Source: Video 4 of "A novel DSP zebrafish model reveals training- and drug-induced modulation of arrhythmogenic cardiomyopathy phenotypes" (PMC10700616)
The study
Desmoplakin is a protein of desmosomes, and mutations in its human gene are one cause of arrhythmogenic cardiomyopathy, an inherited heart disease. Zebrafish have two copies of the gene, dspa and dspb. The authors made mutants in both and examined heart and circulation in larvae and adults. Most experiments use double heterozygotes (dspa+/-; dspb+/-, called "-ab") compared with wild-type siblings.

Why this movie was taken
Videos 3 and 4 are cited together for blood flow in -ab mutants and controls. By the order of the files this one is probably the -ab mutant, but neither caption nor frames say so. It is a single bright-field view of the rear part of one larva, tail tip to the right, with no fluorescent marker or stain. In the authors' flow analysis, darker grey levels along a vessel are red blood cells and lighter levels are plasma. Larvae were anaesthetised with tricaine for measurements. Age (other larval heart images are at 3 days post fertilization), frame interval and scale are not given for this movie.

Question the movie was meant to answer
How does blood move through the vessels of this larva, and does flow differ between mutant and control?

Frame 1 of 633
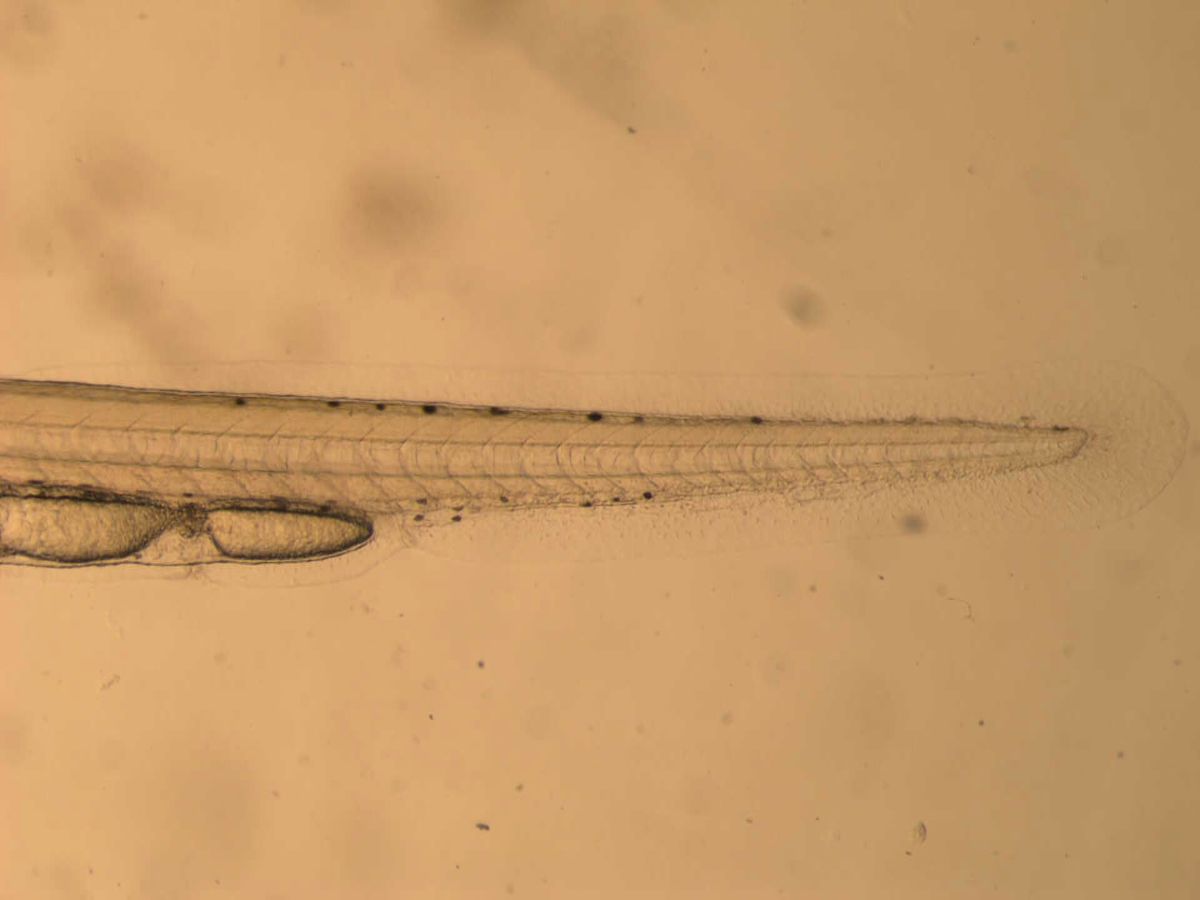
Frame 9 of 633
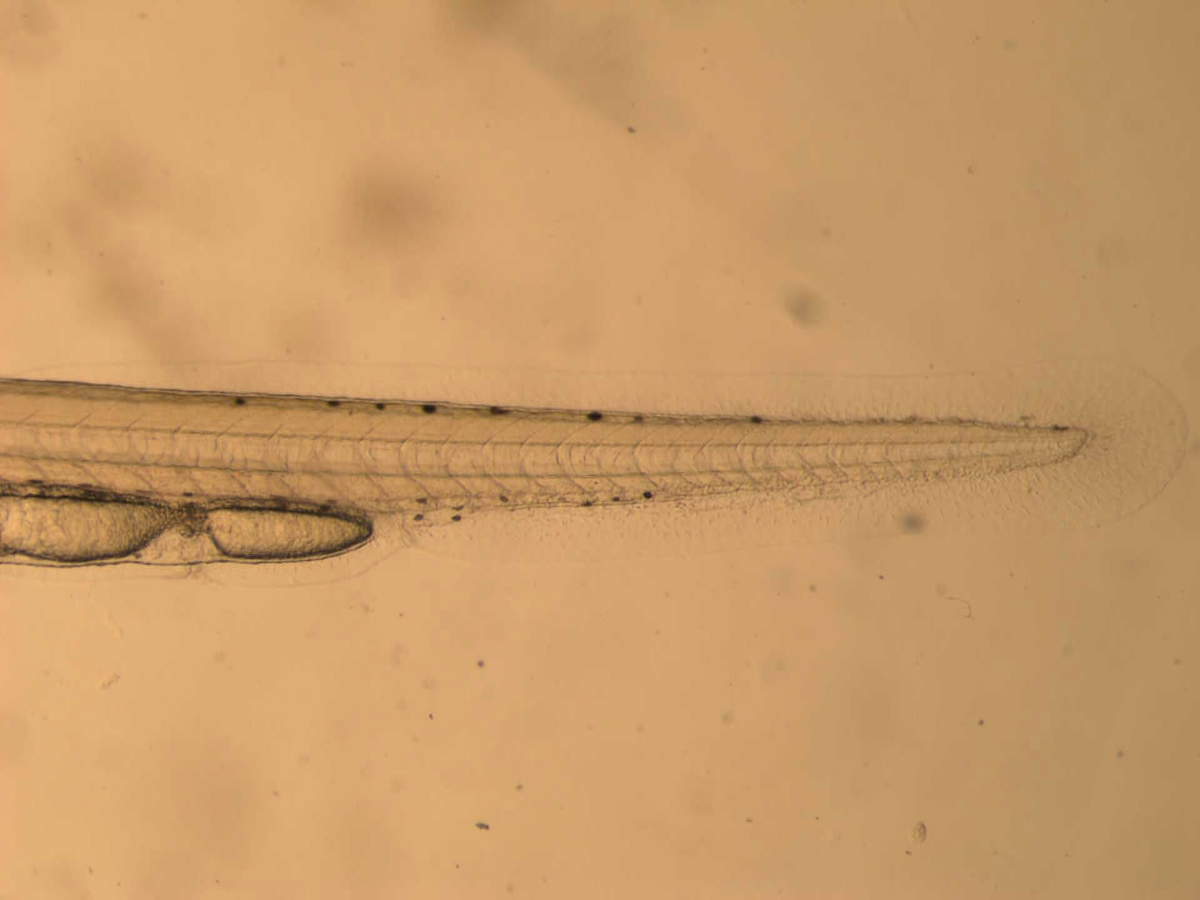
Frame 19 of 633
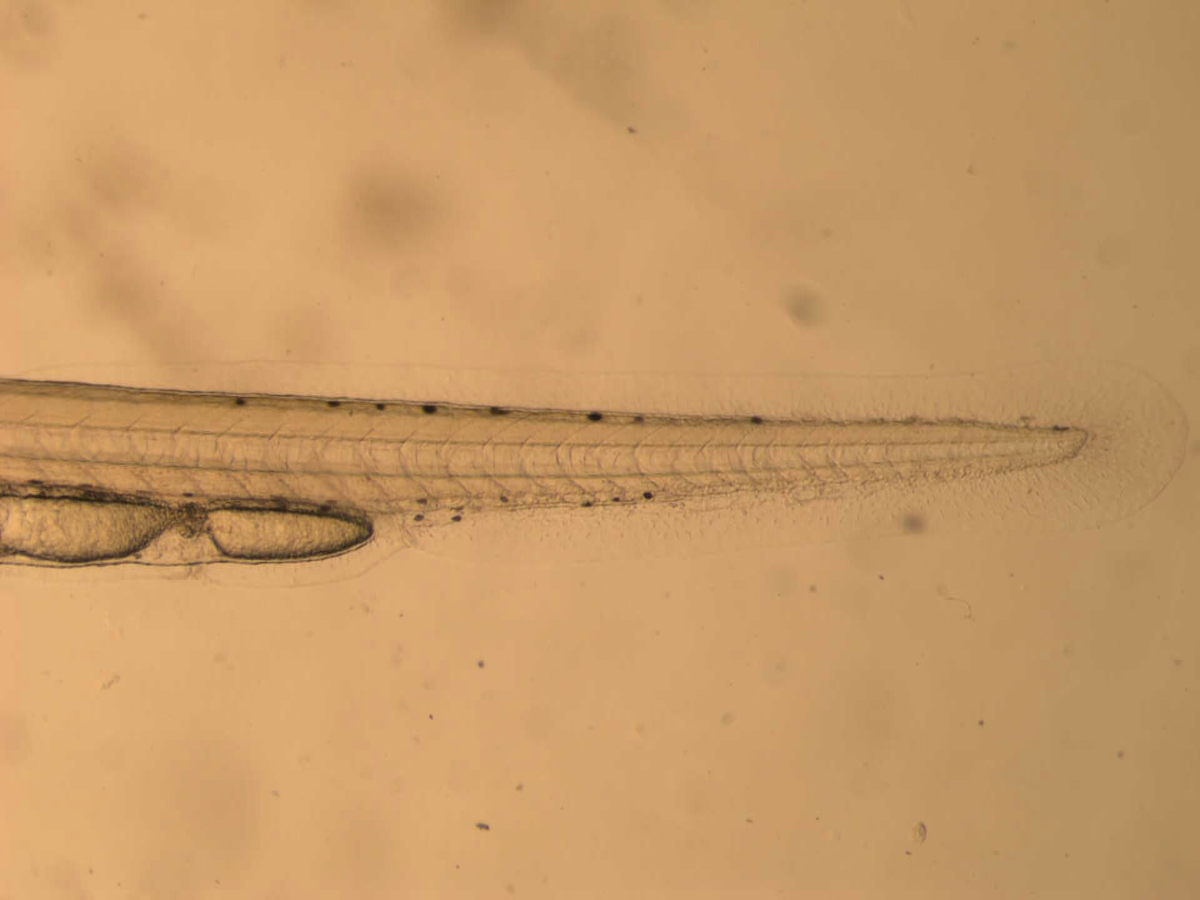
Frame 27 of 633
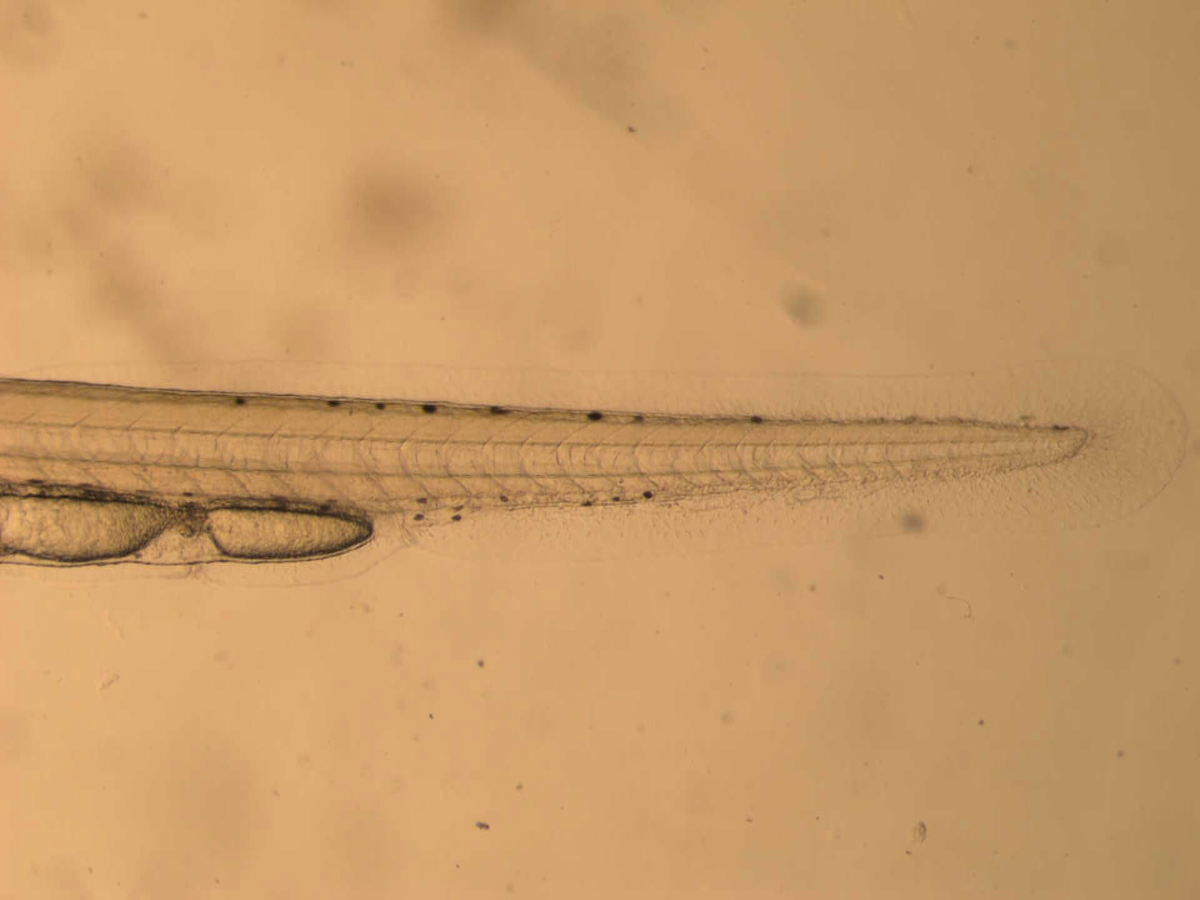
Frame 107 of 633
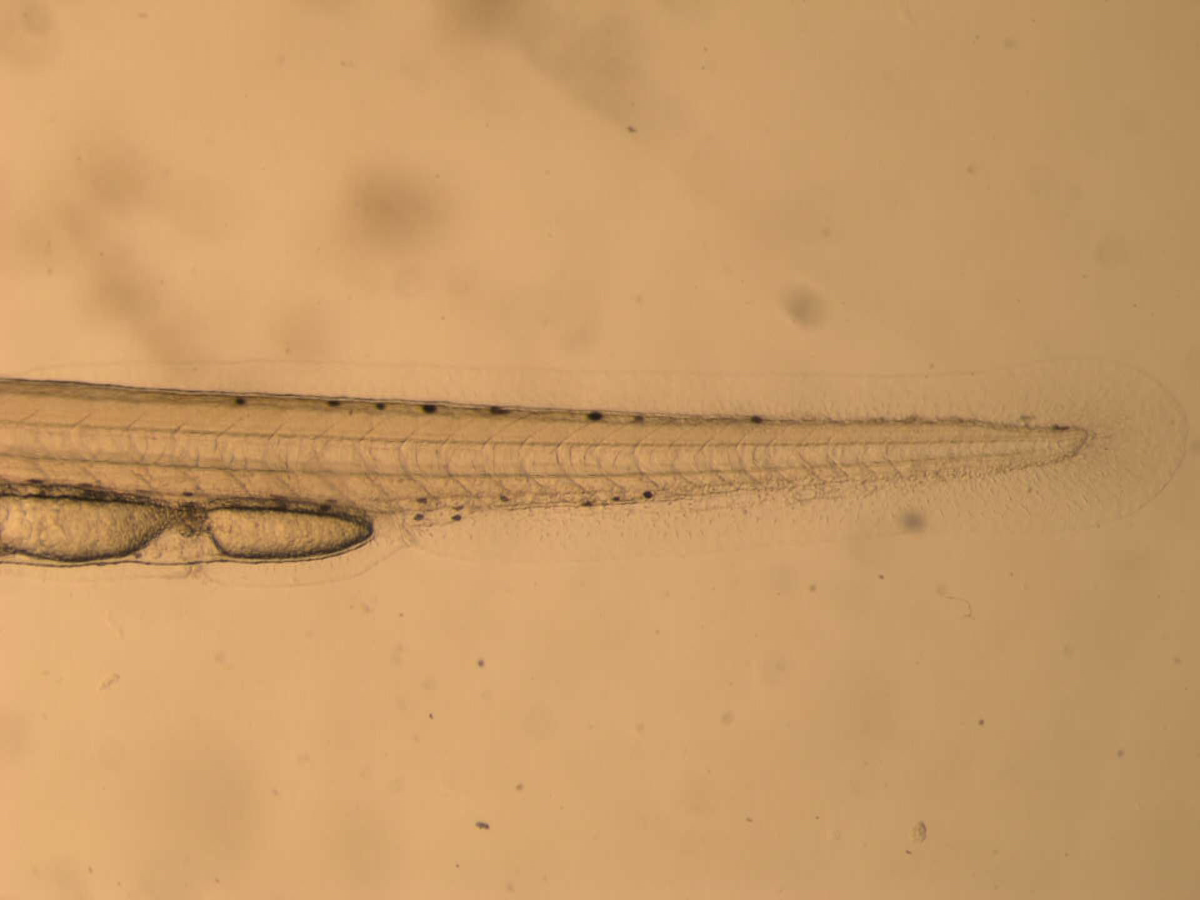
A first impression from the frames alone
No red cells enter the intersegmental vessels, although the aorta and vein carry them throughout. Seen, from the frame-by-frame notes: single red cells can be followed in the caudal artery and vein, but none climbs between the myotomes in about 59 beats. This holds even after packed cells fill the artery from about frame 375, so scarcity of cells at the branch points does not fully explain it. Known: intersegmental vessels in perfused zebrafish larvae normally carry cells almost in single file. The companion Video 3 larva was noted to have cells in nearly all of them. Inference: low driving pressure may leave the branches with plasma only, or the branches may not be open or connected. Both are possible if cardiac output is chronically low, because flow helps shape these vessels. Desmoplakin may also act in vessels directly, but nothing here shows that.

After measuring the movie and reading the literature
Few, not zero, red cells enter trunk vessels
In this slow-flowing zebrafish larva red blood cells do pass through at least four of the small vessels between the muscle blocks, far fewer than in the companion larva, so the report that none enter is wrong.

The first reader saw no red cell climb between the myotomes and suggested low pressure or closed branches. The absence does not hold. Once repeated frames are dropped and drift corrected, at least 13 cells can be followed in four intersegmental vessels, of about 24 segment positions. In two (x~527, 773) they slide ventrally, mostly between frames 150 and 330; in two others (x~709, 808) they climb from the aorta after about frame 400. All four beat shuffled frame order, and four comparison paths do not. A fifth vessel (x~364) shows three faint climbing tracks but fails the shuffle test, and a sixth (x~26) is doubtful, so neither is counted.

Cells going up in some branches and down in others is what arterial and venous intersegmental vessels should show (established anatomy; identity of each vessel is inferred). These four are open. Nothing is known about the lumens of the others.

Sparseness is real in this larva. The same measurement finds cells at 23 positions in Video 3, and dark-event occupancy above the aorta is about 33 times higher there. The aorta here is slow, 3-4 pixels per unique frame; Video 3 is clearly faster, but its number is rough.

Why so few enter is not settled. Entry at x~808 follows the arrival of packed cells in the aorta, as a supply limit would predict. Against that, x~709 lags by over a hundred frames and receives one cell, the aorta at x~364 was densest well before its probable entries, and most positions stay empty after the packed band passes. I still favour slow flow with few cells per branch, but only at about 60%. Narrow or plasma-only branches, missed faint cells, and a stage or anaesthetic difference between the larvae remain. Lumen, plasma flow, genotype and response to changed heart output cannot be tested here, with one larva per condition.

The paper reports lower aortic velocity in -ab larvae (Supplementary Fig. 9 legend, four against seven), no morphological vascular defect, slower hearts and, in some mutants, hearts without blood cells. I found no intersegmental score; the plotted panel could not be opened, and Figs 1, 2, 3 and 7 do not show trunk vessels. The nearest work opened grades red-cell flux in these vessels from high to zero in Marcksl1 mutants (PMC10721208), so sparse entry is a known kind of result. As stated the finding is a miss from still frames; what is left is one larva with thin traffic, a plausible companion of a published flow defect.

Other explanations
1. Every ISV closed or unconnected: excluded for the four that carry cells. Some of the empty ones narrow, closed or plasma-only: about 40%; no marker to tell. For: empties persist after packed cells pass. Against: the paper says no morphological defect was found in the vascular tree, with no ISV data shown.
2. Cells missed in some ISVs by blur or being on the far side: about 20%. For: tracks at x~26 and 364 are near the detection limit. Against: the same measurement finds 23 positions in Video 3, whose cells are faster but far more numerous.
3. Tracks are drift, pigment flicker or compression: <3% for the four firm vessels. Against: scores exceed shuffled order, bright-track scores are lower (0.88-1.79), direction differs between vessels, and compact spots are visible at x~773 and 709.
4. Stage, tricaine or condition differs between the two larvae: about 40% as a contributor. Yolk extensions look different; the paper reports developmental delay in -ab larvae (Fig. 1).
These are not mutually exclusive.

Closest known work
PMC10721208 (opened in passages), nearest: Marcksl1 knockout zebrafish embryos classed by red-cell flux per ISV as high (>4 per s, 4 embryos), mid (1-4, 6), low (0-1, 3) or zero (2), flux tracking lumen diameter, with lower mean heart rate in low and mid groups; it also notes some ISVs with 'already low RBC perfusion'. Same: sparse or absent cells in ISVs. Differs: other gene, lumens measured. Left as new: only that one larva, probably dsp -ab, shows sparse ISV traffic.
PMC8977097 (opened in passages): low flow by tricaine or tnnt2a knockdown with svep1 loss gives gaps and poor lumens in the dorsal vessel. Same: low flow and trunk-vessel connection. Differs: structural defects imaged from 30 to 48 hpf.
PMC10700616: source paper, aortic velocity only.
PMC9251365: abstract opening only, not opened.

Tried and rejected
Raw and frame-difference SD maps hid the sparse cells; repeat removal and drift correction were needed. x~437 late feature is flicker near f613, not a track. x~364 and 26 were demoted from counted vessels after shuffling. The simple claim that entry follows the packed band was weakened by x~364 and by the lag at 709. Displacement tracking in Video 3 is unreliable. The beat count of about 59 was not verified.

